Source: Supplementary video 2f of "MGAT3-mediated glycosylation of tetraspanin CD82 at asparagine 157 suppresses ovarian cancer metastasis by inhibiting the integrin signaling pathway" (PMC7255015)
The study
The authors ask whether N-glycosylation of the tetraspanin CD82, in particular at asparagine 157, affects adhesion, integrin signalling and migration of human ovarian cancer cells. They compare stable ES2 lines carrying an empty vector (MCS), wild-type CD82-Flag, or CD82 with asparagine 157 changed to glutamine (N157Q).

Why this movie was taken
It belongs to a set of six (2a-f) from a high-content migration assay of these lines with or without RGD-motif peptides, which compete with fibronectin for integrin binding. The caption does not name the condition; from the file order, this is probably N157Q cells with RGD peptides. Cells were serum-deprived, then seeded on fibronectin in 1% serum and imaged on an Operetta system; the methods give 4 h of monitoring. Single panel, 33 frames; cells appear light grey on black (imaging mode not stated). Coloured lines appear to be software tracks of individual cells; the colour code is not explained. No clock or scale bar; frame interval not stated.

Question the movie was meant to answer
How, how far and how fast do individual cells move on fibronectin in this condition?

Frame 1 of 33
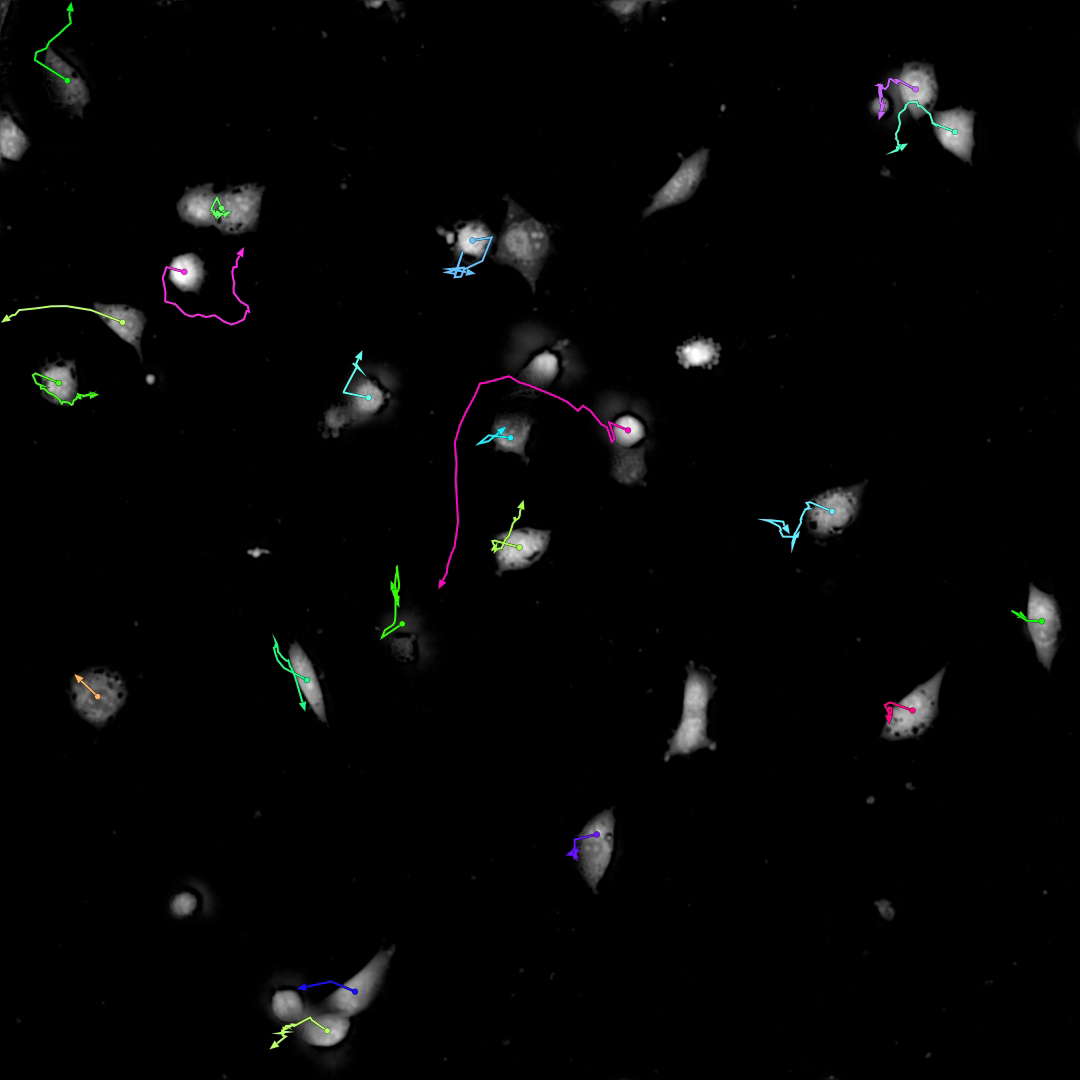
These are human ovarian cancer cells that crawl on fibronectin by gripping its RGD motif through integrins such as α5β1. In migrating cells generally, actin pushes the front forward, new adhesions take the traction, and myosin contraction and adhesion release bring up the rear. CD82 is a membrane tetraspanin known to organise integrins and often to restrain motility. The N157Q change removes one of its N-glycan attachment sites, and soluble RGD peptide, if this is that condition, competes for the integrins, so the test is how well cells can still adhere and move.

The population is sparse and unevenly spread, so most cells can move without crowding. Several cells are spindle-shaped or polygonal with tapered ends, showing they have attached and probably carry tension. Others stay compact and bright, as thicker, poorly spread cells would if this is phase-derived contrast. One bright cell has a knobbly edge that could be blebbing, from stress or death.

The tracks already appear to show each full path, starting at the dot. Most fold back near their origin; a few reach far, including one from a rounded cell. Many share a similar first leftward step, which suggests a field shift rather than crawling.

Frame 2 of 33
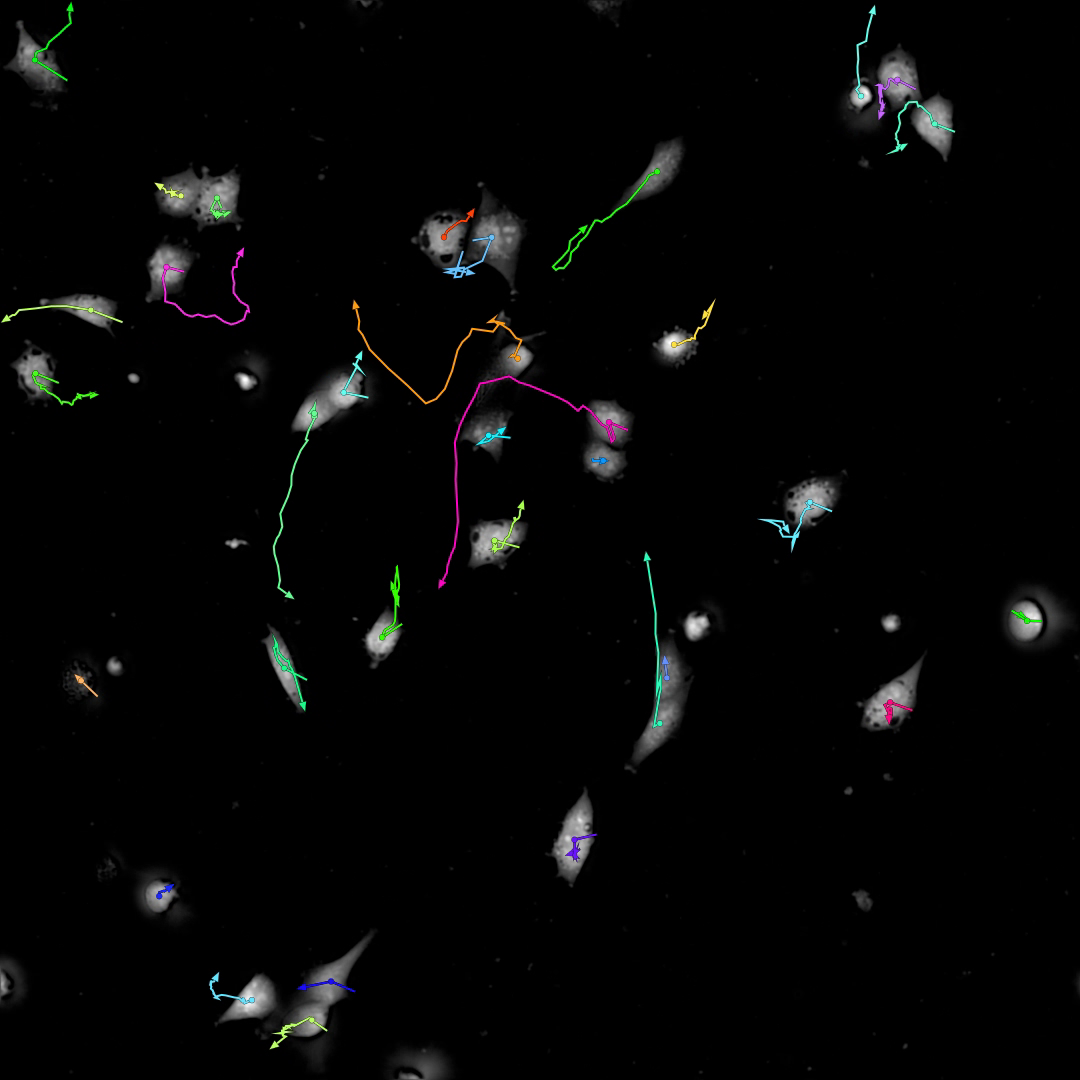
Several cells are still settling and spreading on fibronectin, so adhesion changes more than position here. The brightest round cell near the centre flattens into a polygon beside its neighbour, another round cell at upper left becomes broader and dimmer, and one in the lower cluster gains tapered ends. Probably integrins are engaging fibronectin while actin pushes the edge outward; if RGD peptide is present, it does not block this in every cell. Below the centre, a single blunt-ended cell is now two cells touching end to end; no rounding preceded this, so arrival of a second cell is likelier than division, but the join was not seen.

Adhesion is also being lost. The spindle cell near the right edge has rounded up with a halo, which could be entry into mitosis or peptide-weakened attachment. The mottled cell at lower left leaves only a faint speckled remnant, suggesting death or detachment. The knobbly cell still has rounded surface protrusions, so blebbing is plausible.

Cells and debris shift together by the same amount, confirming field movement, so this first track step should not count as migration.

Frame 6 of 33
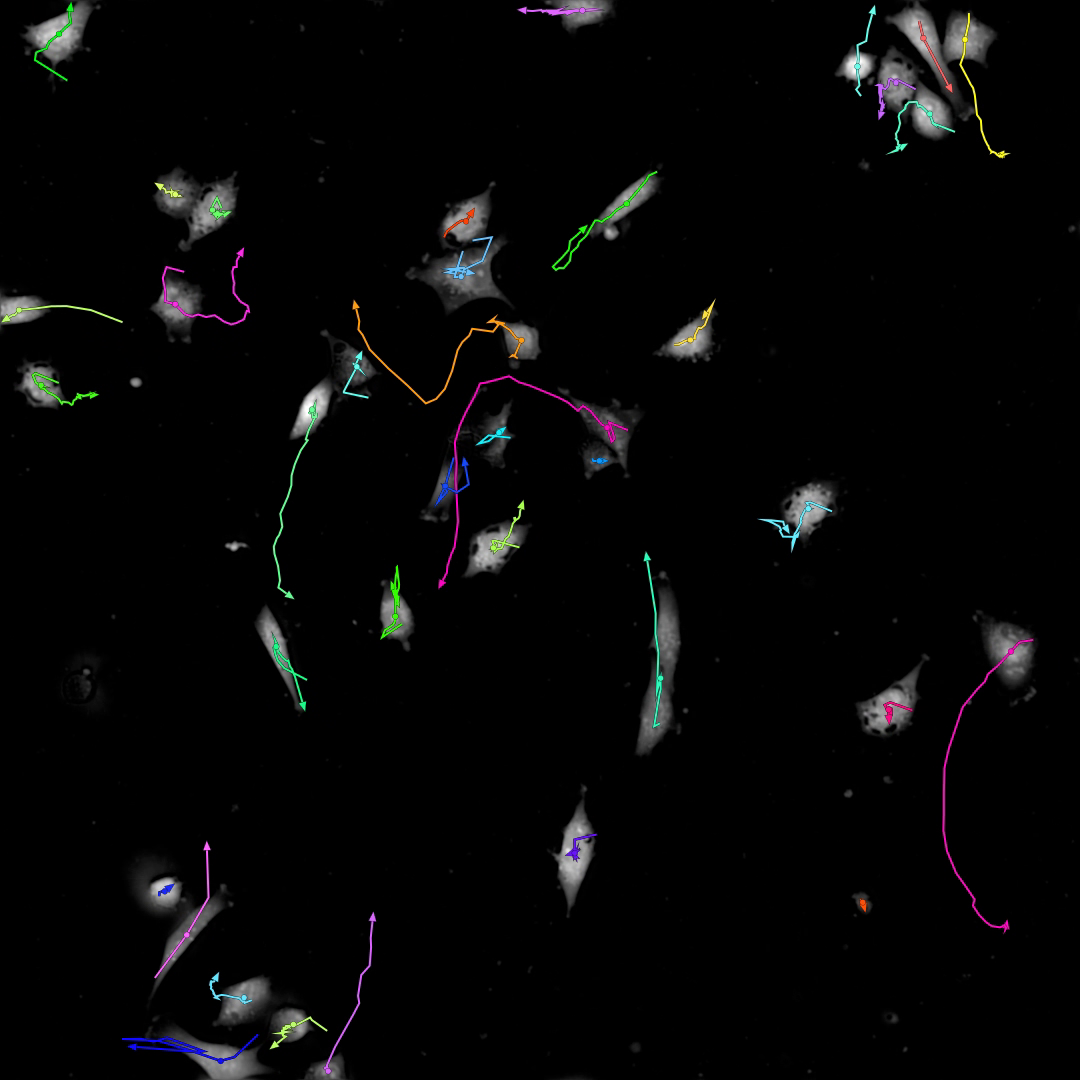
Adhesion is now turning into locomotion, but only in some cells. Elongated cells advance along their long axis: the left-edge spindle has travelled nearly a cell length and is leaving the field, another has crossed the lower edge and climbed past the cluster there, and a spindle slides in from the top edge beside the upper-right cluster. Polarity probably keeps actin protrusion and rear release aligned in these cells. Several polygonal cells with dark vacuole-like spots instead stay put while their edges change.

Spreading continues too. The knobbly cell has spread into a triangle that still carries small edge knobs, so blebbing did not stop it from attaching. The rounded cell near the right edge re-spread as a single cell, making mitosis unlikely; its attachment loss was reversible, though its track was broken and restarted.

Touching cells also separate. In the left-central pair, one thins out while its partner stays compact and tapered. Near the centre, a very thin cell slides out from beside a bright one, probably after overlapping it rather than by division. If RGD is present, competition is clearly incomplete.

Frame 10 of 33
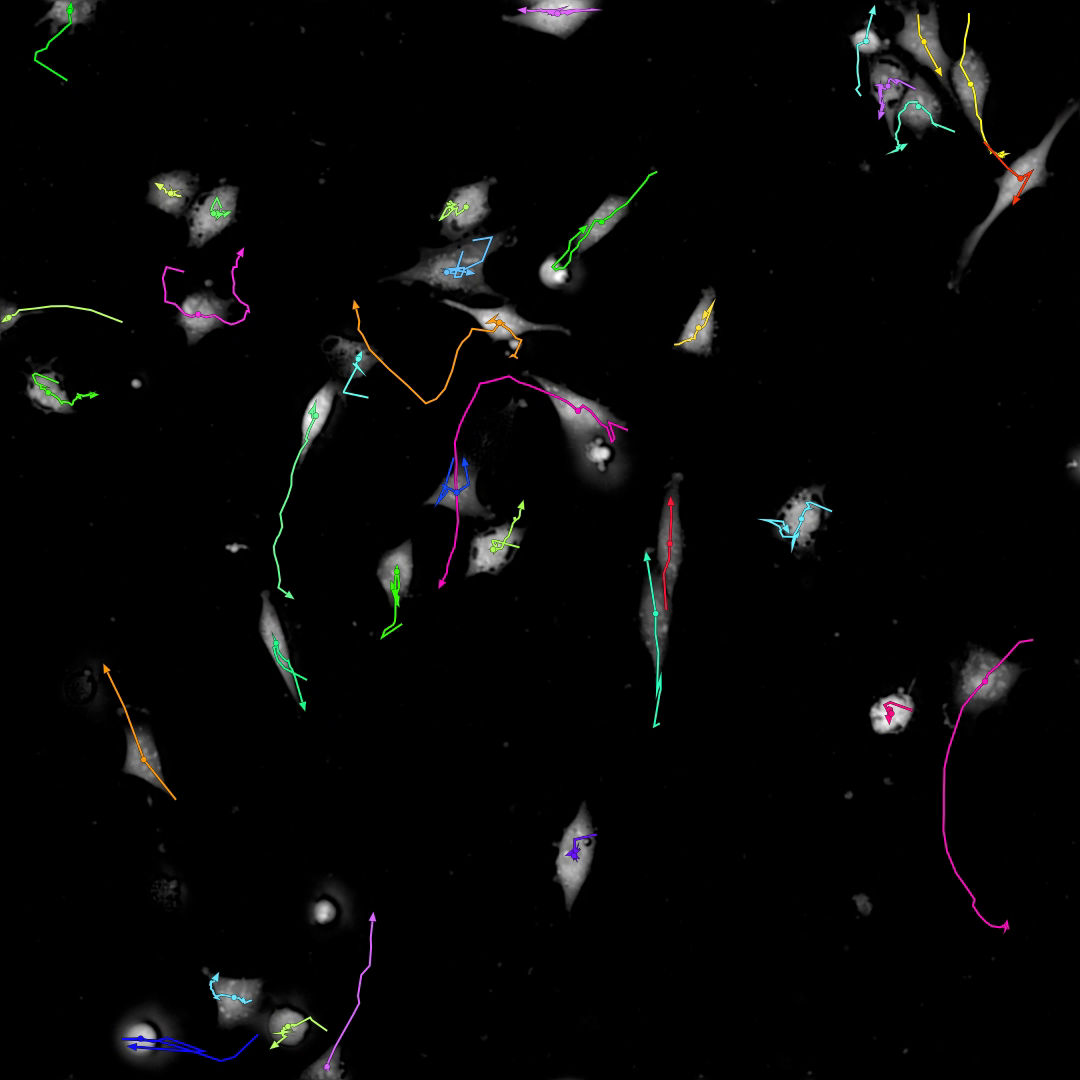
Motile cells keep polarising, while others repeatedly let go of the fibronectin. The spindle that came in from the top edge passes the upper-right cluster, spreads briefly and then stretches between two long opposed processes. A compact central cell first contracts, then becomes bipolar. The long mid-field spindle proves to be two cells in tandem, both advancing along the shared axis, and the lower-left spindle climbs well away from its cluster.

The thin central cell broadens, rounds up and quickly re-spreads as one cell, so this is another reversible loss of adhesion rather than division. A vacuolated cell on the right now rounds, leaving a thin process that is probably a retraction fibre; the flat bottom-edge cell also balls up after elongating. Partial loss of adhesion can itself trigger contractile rounding with retraction fibres in other cells (PMC10165398), and RGD competition could contribute, but mitotic entry remains possible for these two.

Right of the centre, one cell of a touching pair collapses to a speckled disc, then becomes a bright lobed body with blebs, suggesting detachment or death, while its partner elongates and stays attached. The faint lower-left remnant briefly reappears as a round outline, so its fading did not establish death; focus may contribute. Other round bodies that appear abruptly in open areas are probably drifting, not crawling.

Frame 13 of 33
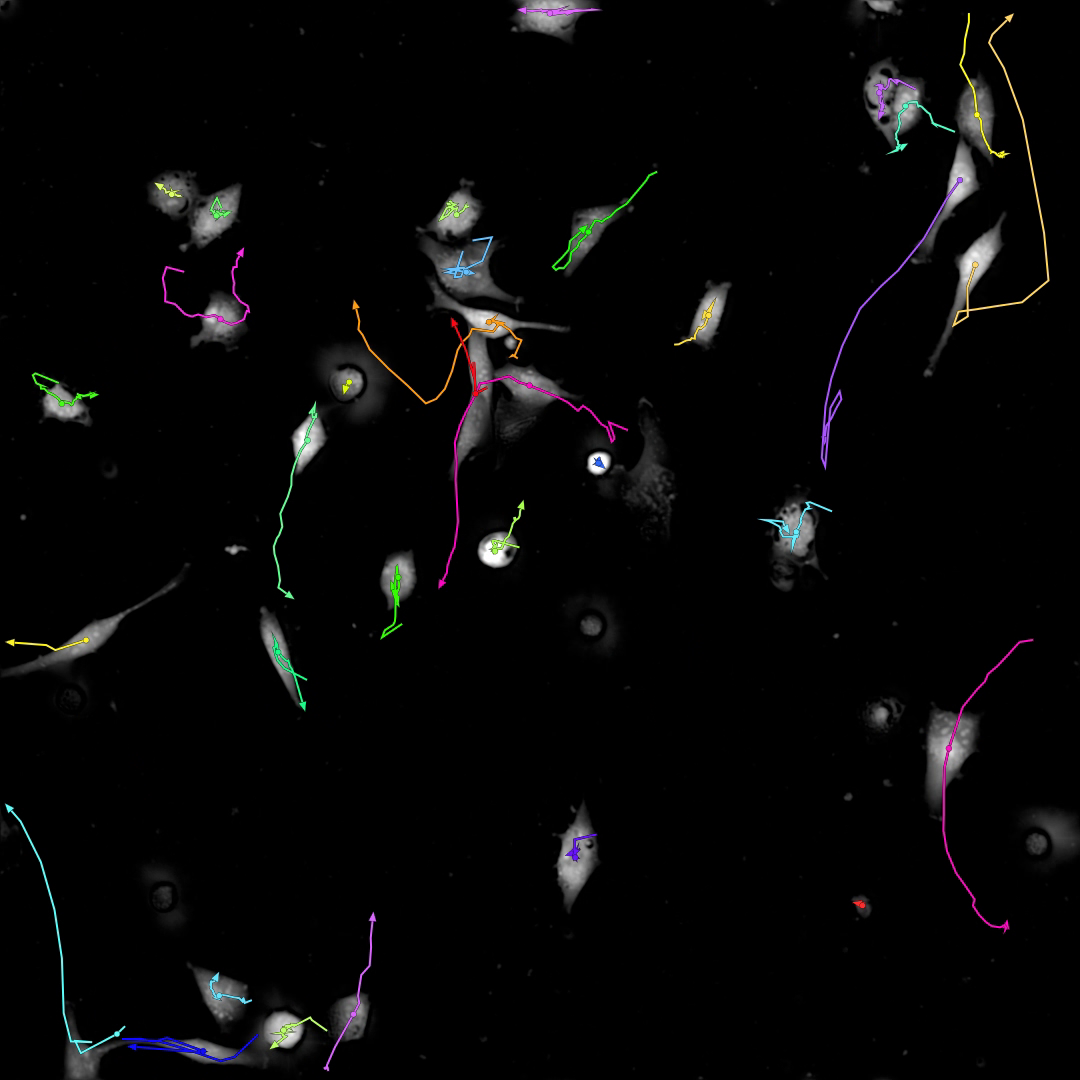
Rounding now leads to different fates. The balled-up cell at the bottom edge gives way to two cells that spread in opposite directions, each with its own track. This favours division followed by daughter re-adhesion, though a neighbouring arrival is possible. The rounded cell on the right instead becomes a dim, mottled remnant with no visible daughters, favouring detachment or death, and the thinned member of the left-central pair fades, leaving a haloed sphere. A vacuolated central cell has just rounded; its fate is open.

Meanwhile, polarised cells keep migrating. The large cell on the right descends with a broad process extended ahead. In the upper-right group, the stretched cell probably retracts its upper process as its body follows the lower one, consistent with contraction releasing the rear. At the centre, a compact cell emerges beside a nearly invisible, ridged flat cell, and slender cells now stand in line there.

The tandem pair drifts side by side, then disappears as two distinct spindles, leaving a faint, speckled flattened cell whose identity is uncertain. The change across this last step equals that normally seen over two frames, so one time point is probably missing; abrupt shape changes and broken tracks here should not be read as faster behaviour.

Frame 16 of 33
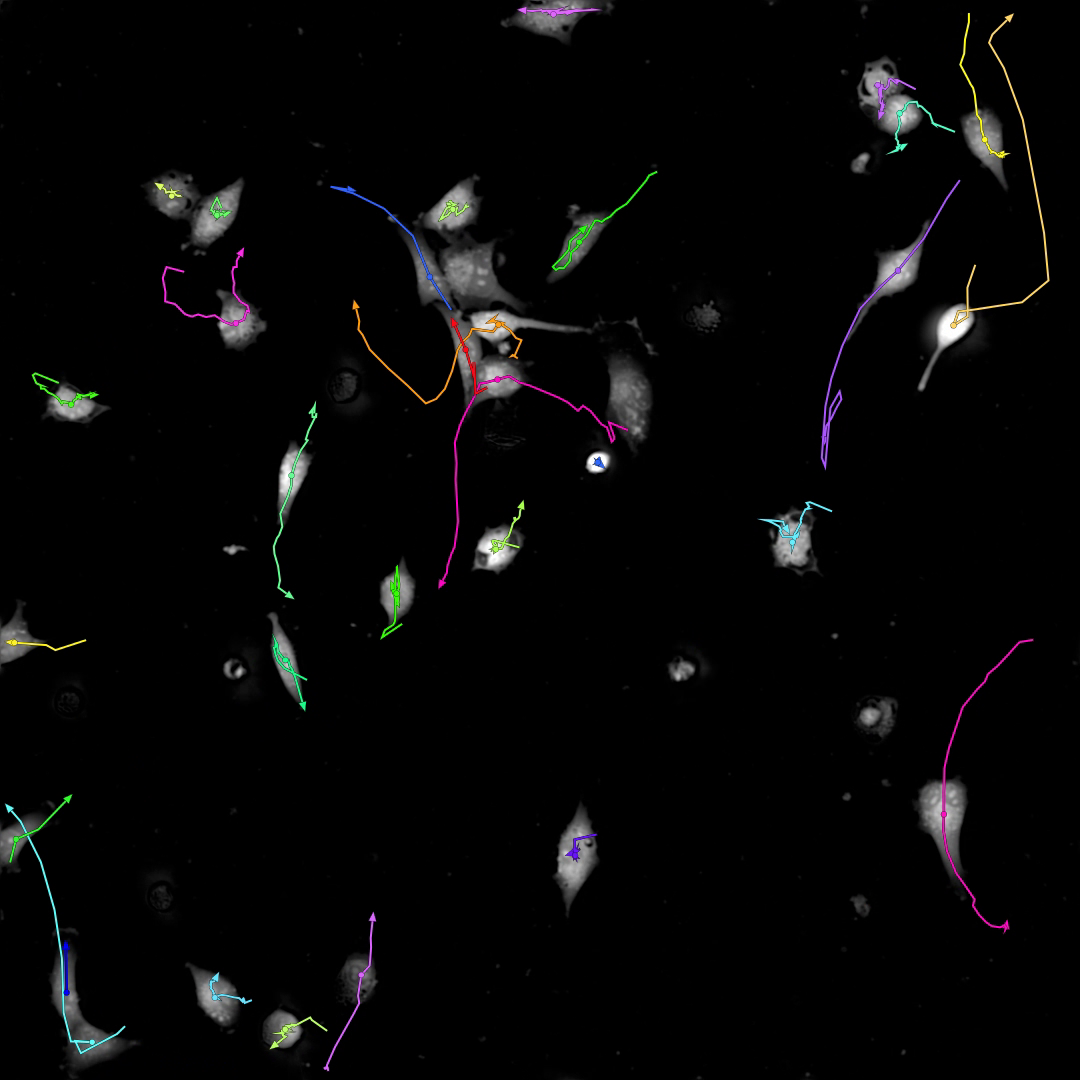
Rear release is now driving movement in the polarised cells. The left-edge cell withdraws its long trailing process as its body leaves the field. The upper-right spindle breaks clear of its group and advances along its lower process. In the central cluster, slender cells begin to stream upward in file, squeezing past the bright bipolar cell and the flat cell above it. Actomyosin contraction probably pulls in the rear in each case while the front holds.

An upper-right cell instead draws its body down and balls up abruptly, keeping one thin tail. Weak grip, perhaps from RGD competition, could let contraction round the cell, but mitotic entry also leaves such retraction fibres.

Rounding again has opposite outcomes. The vacuolated central cell re-spreads as one cell, arguing against division. The formerly knobbly cell right of centre, which had elongated, shrinks, becomes knobbly again and leaves only a faint speckled disc, suggesting blebbing death or detachment.

The faint flattened cell proves alive: it moves upward with a thin, ruffled edge ahead. At lower left, two touching cells rearrange abruptly at the last step, making identities there uncertain.

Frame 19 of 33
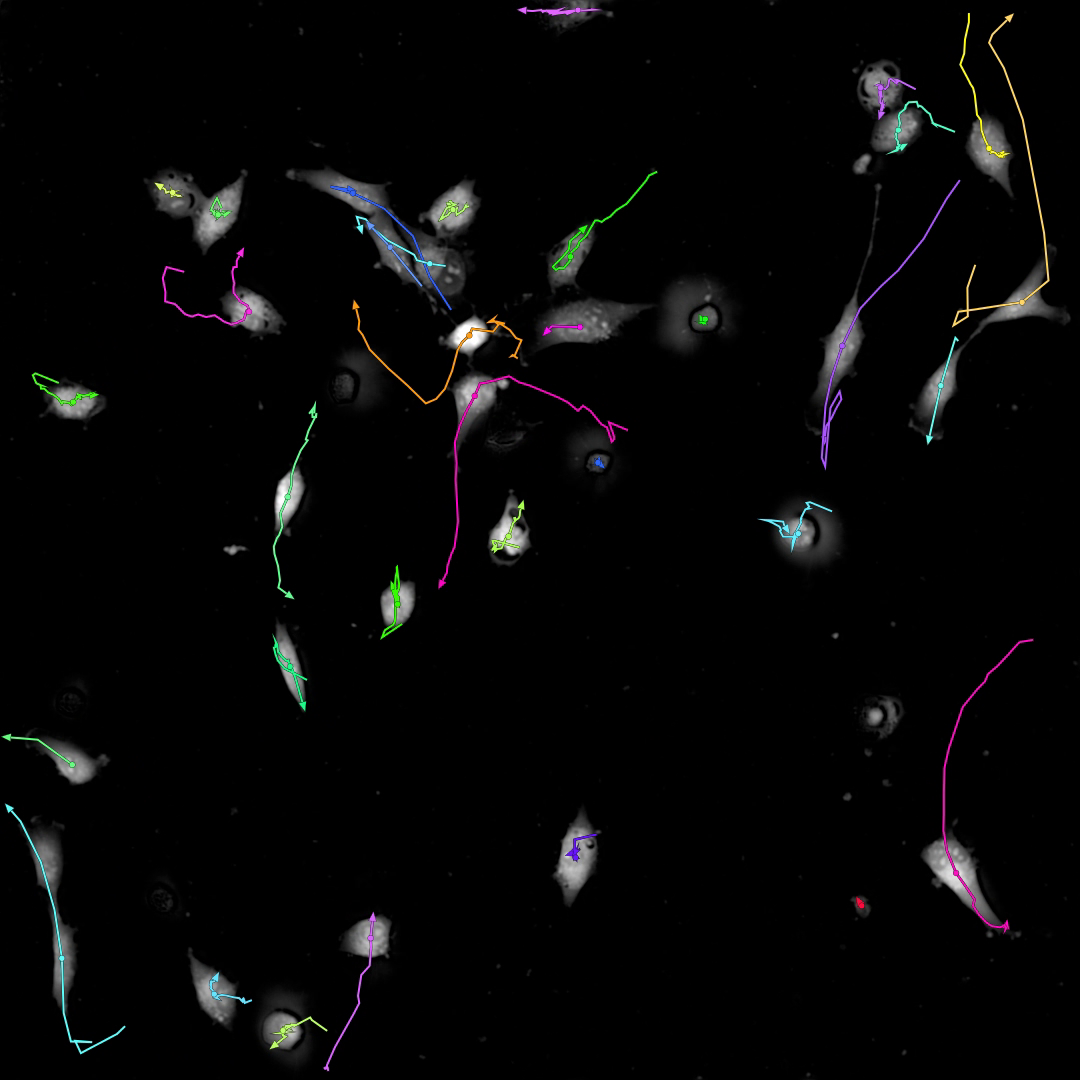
Mitosis now explains one of the rounding events. The upper-right cell that balled up with a thin tail splits into two touching round bodies, which quickly flatten and draw apart as a triangle and a spindle, still joined by a thin strand that is probably an intercellular bridge. This favours mitotic rounding, with the tail as a retraction fibre, over a simple loss of grip. Both daughters re-adhere, so integrin anchorage is still available even if RGD is present.

The neighbouring spindle pulls its body downward while its rear stays anchored, drawing out a long thin tail, so front traction outpaces rear release. The ruffled flattened cell instead turns: it withdraws its lower end and re-forms as a sideways-elongated cell. The slender cells of the central cluster move clear of it along a shared diagonal. At lower left, two cells line up in tandem and climb along the left edge.

The bright central cell retracts its long process and rounds, as does the vacuolated cell on the right; their fates are open. The knobbly cell's speckled disc becomes a round body again, so its death is not established.

